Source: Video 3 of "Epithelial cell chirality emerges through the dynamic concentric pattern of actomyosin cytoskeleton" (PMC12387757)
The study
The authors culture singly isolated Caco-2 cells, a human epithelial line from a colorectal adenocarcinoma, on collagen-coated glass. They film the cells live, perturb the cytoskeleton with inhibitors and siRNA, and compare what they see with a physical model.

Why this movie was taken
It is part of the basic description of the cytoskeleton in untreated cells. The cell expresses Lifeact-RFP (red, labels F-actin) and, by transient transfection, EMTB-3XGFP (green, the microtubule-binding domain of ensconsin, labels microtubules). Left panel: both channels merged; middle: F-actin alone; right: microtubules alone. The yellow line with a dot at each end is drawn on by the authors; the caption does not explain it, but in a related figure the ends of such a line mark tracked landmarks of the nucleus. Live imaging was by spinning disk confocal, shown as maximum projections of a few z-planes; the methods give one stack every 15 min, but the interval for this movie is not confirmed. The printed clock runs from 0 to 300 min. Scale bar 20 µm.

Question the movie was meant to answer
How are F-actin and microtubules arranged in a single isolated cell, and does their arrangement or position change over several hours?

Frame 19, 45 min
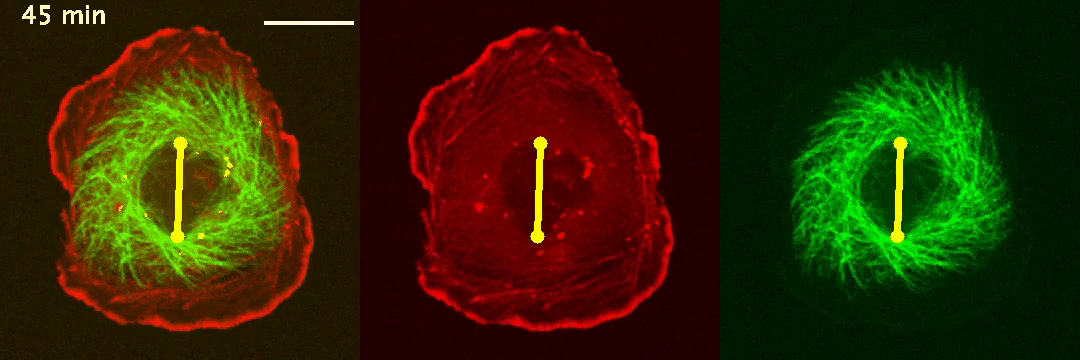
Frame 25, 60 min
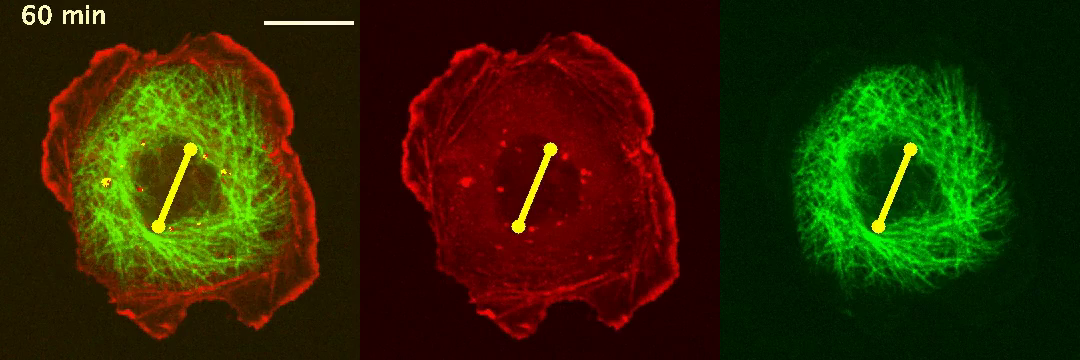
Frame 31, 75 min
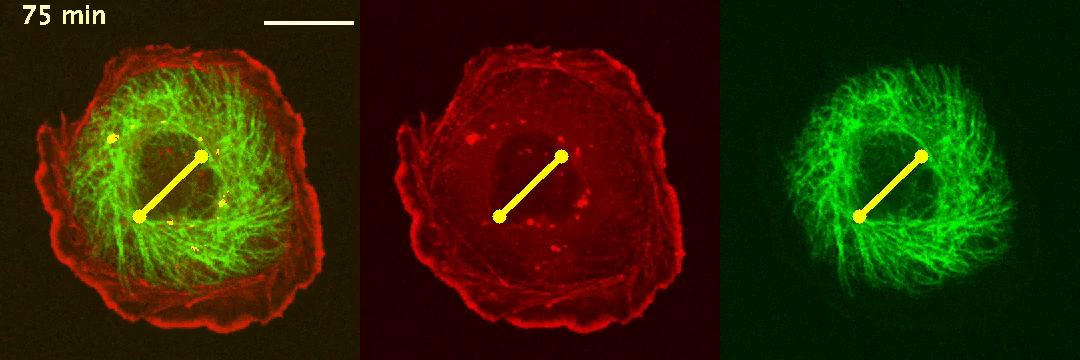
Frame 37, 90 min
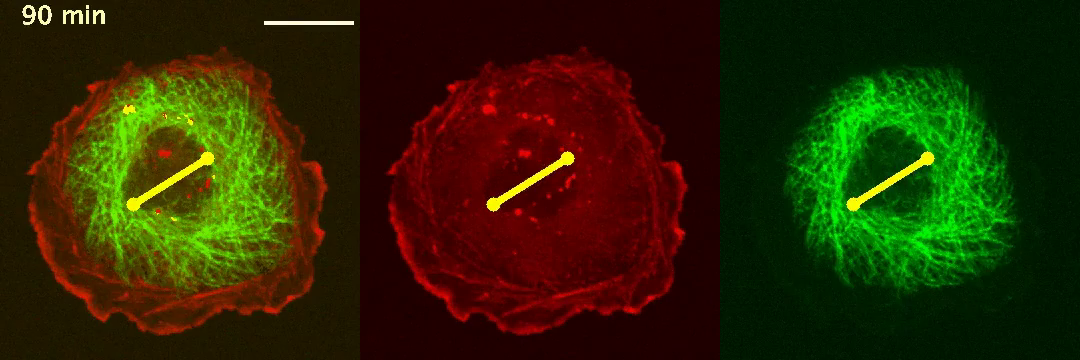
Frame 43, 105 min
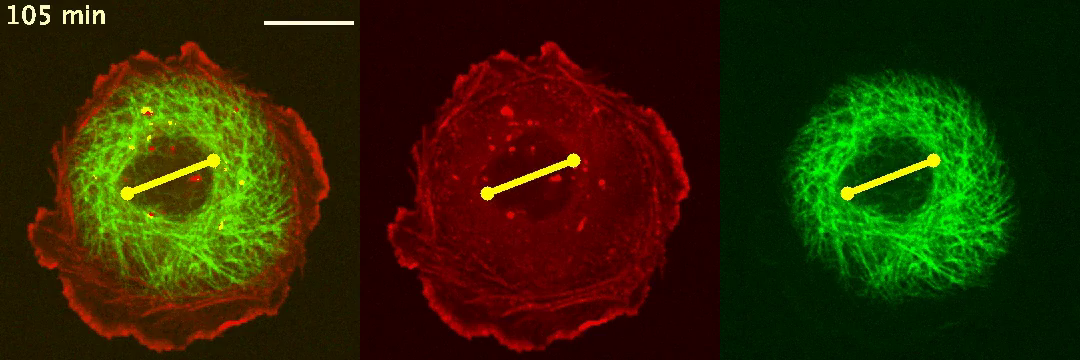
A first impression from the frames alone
A microtubule focus and a pointed nuclear tip go round together. At 45 and 60 min microtubules converge at the lower nuclear pole. At 90, 135, 165, 180 and 195 min a dense or converging patch is again seen beside that same landmark, after it has moved to the left and upper left. The nucleus is often tapered there (clearly at 45, 90, 135 and 165 min). From 210 min convergence appears instead near the opposite pole. Inference: the focus could be an organising centre or linker-rich site that pulls this pole, acting as the handle by which cytoplasm drags the nucleus. Its weakening during slow turning would be informative. Alternatively, filaments simply crowd around any protruding corner. The notes mention the link only around 60 min and do not follow it.

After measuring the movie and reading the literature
Microtubules converge at a nuclear corner while turning
In one turning human epithelial cell, microtubules point toward the same protruding corner of the nucleus in 13 of 21 time points as it travels round, but nothing shows that this corner is what turns the nucleus.

The decisive tests could not be run: no second cell with microtubules, no stacks faster than 15 min, no marker of a centrosome or anchoring site. Everything below is one cell and 21 stacks.

In this untreated Caco-2 cell one corner of the nucleus, marked by one end of the authors' line, stays proud of the outline in 20 of 21 stacks while the nucleus turns clockwise about 223 degrees in five hours, fast at first (about 100 degrees per hour), then slowly (about 20). The Lifeact-free hole shows the same bulge on average. The landmark was probably chosen on that corner, and in the first 90 min another bulge is larger.

I scored, at every position round the nucleus, how well nearby filaments point at it. The corner is above the 80th percentile in 13 of 21 stacks; the other end of the line, which carries the same drawn dot, in 1 of 21. With other settings the count is 10 to 13 against 0 to 2, and at most 0.45% of decoy paths do as well. By eye convergence is plain from 45 to 75 min. It is not continuous: the corner is below the median at 15, 105, 120, 240 and 300 min, and the strongest convergence lies near the corner in only about half the stacks. Successive stacks resemble each other, so the statistics are weaker than they look.

Two parts of the first reading fail. Brightness beside the corner is only weakly raised and about what the corner's shape predicts. From 210 min convergence does not move to the opposite pole; it remains high at the corner in 5 of 7 stacks, while a bright patch appears on the flank.

The handle interpretation is not supported. In the source's data nocodazole-treated cells still rotate without a significant loss of speed (n=11, p=0.12, median somewhat lower), and the authors saw no visible linkage to the nucleus. Here focus strength does not follow speed.

Crowding at any protruding corner does not account for the orientation focus either: 40 other, smaller and less certain corners showed no excess. A centrosome or anchor riding with this corner remains possible, but interphase Caco-2 microtubules are reported mainly non-centrosomal. I prefer joint transport of a stable corner and its microtubules by actomyosin-driven flow. That is inference: the microtubule pattern's own rotation could not be measured reliably.

The source does not discuss the focus in the passages read or plot it in the microtubule figures opened. A microtubule site beside a nucleus is familiar; its repeated appearance at one travelling corner is a modest lead.

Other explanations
1. A centrosome or other organising site sits beside this corner and rides with the nucleus, perhaps shaping it but not turning it: about 20%. For: convergence specific to P1 in 13 of 21 stacks over about 223 deg of turning. Against: no marker; below the median in 5 of 21 stacks; red puncta do not stay clustered at P1 (mean vector length 0.04-0.31, direction near P1 mainly 150-240 min); interphase Caco-2 microtubules reported mainly non-centrosomal. Untested.
2. The focus pulls on the corner and is the handle for rotation (first reader): about 4%. Against: rotation persists in nocodazole; source saw no visible linkage of nucleus to other structures; no correlation with speed. A microtubule pull that sharpens the tip without driving rotation is untested.
3. Chance, landmark choice and pixels hidden by the drawn line: about 16%. For: 1 cell, 21 autocorrelated stacks, landmark probably chosen on the corner, focus intermittent. Against: the other end has the same drawn dot and passes the 80th percentile in only 0-2 of 21 stacks; result survives wider masking of the line and excluding 10 px round the nucleus.

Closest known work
Nearest opened: PMC12387757 (source): same cell and movie, nuclear turning that continues without microtubules; does not follow a focus or corner. Left as new: the intermittent convergence at one travelling nuclear corner, in 1 cell.
PMC7348834 (opened by search terms, review): the centrosome usually lies about 0.2 micron from the nuclear envelope; makes a perinuclear focus ordinary, but not one riding at a corner of a turning nucleus.
PMC11717264 (opened by search terms): Caco-2 interphase microtubules mainly non-centrosomal, centrosomal ones predominate after CAMSAP2 loss; same line, no nuclear corner or rotation.
PMC5640514 (abstract only): microtubule nucleation from the nuclear envelope via nesprin-1alpha/Akap450 positions muscle nuclei; different cell and motion.
PMC7725499 (abstract only): nuclear-envelope organising centre via AKAP6; no rotation.
PMC8019731 (abstract only): microtubules and dynein in neutrophil nuclear shape; related shape effect only.
Searches for nuclear rotation with dynein, centrosome or actomyosin did not return this case; the search covers titles and abstracts only and missed relevant rotation literature, so absence is weak evidence.

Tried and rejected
The first threshold segmentation lost the tip under the drawn line at early times and was replaced by a contour tracer; its density ratios were discarded. A first robustness run gave no output and was rerun with fewer settings. Came out against: density fixed at P1; focus moving to the opposite pole from 210 min; focus strength tracking speed; puncta marking the site; microtubule pattern lag matching the nuclear step. For 0-90 min the largest nuclear bulge was at +94 deg. The red outline at 90 min is poor (solidity 0.79), and Video 1 outlines are too faint for a taper comparison. The nocodazole nucleus reaches radius 1.25 at one time, so a corner can occur in nocodazole (1 cell).

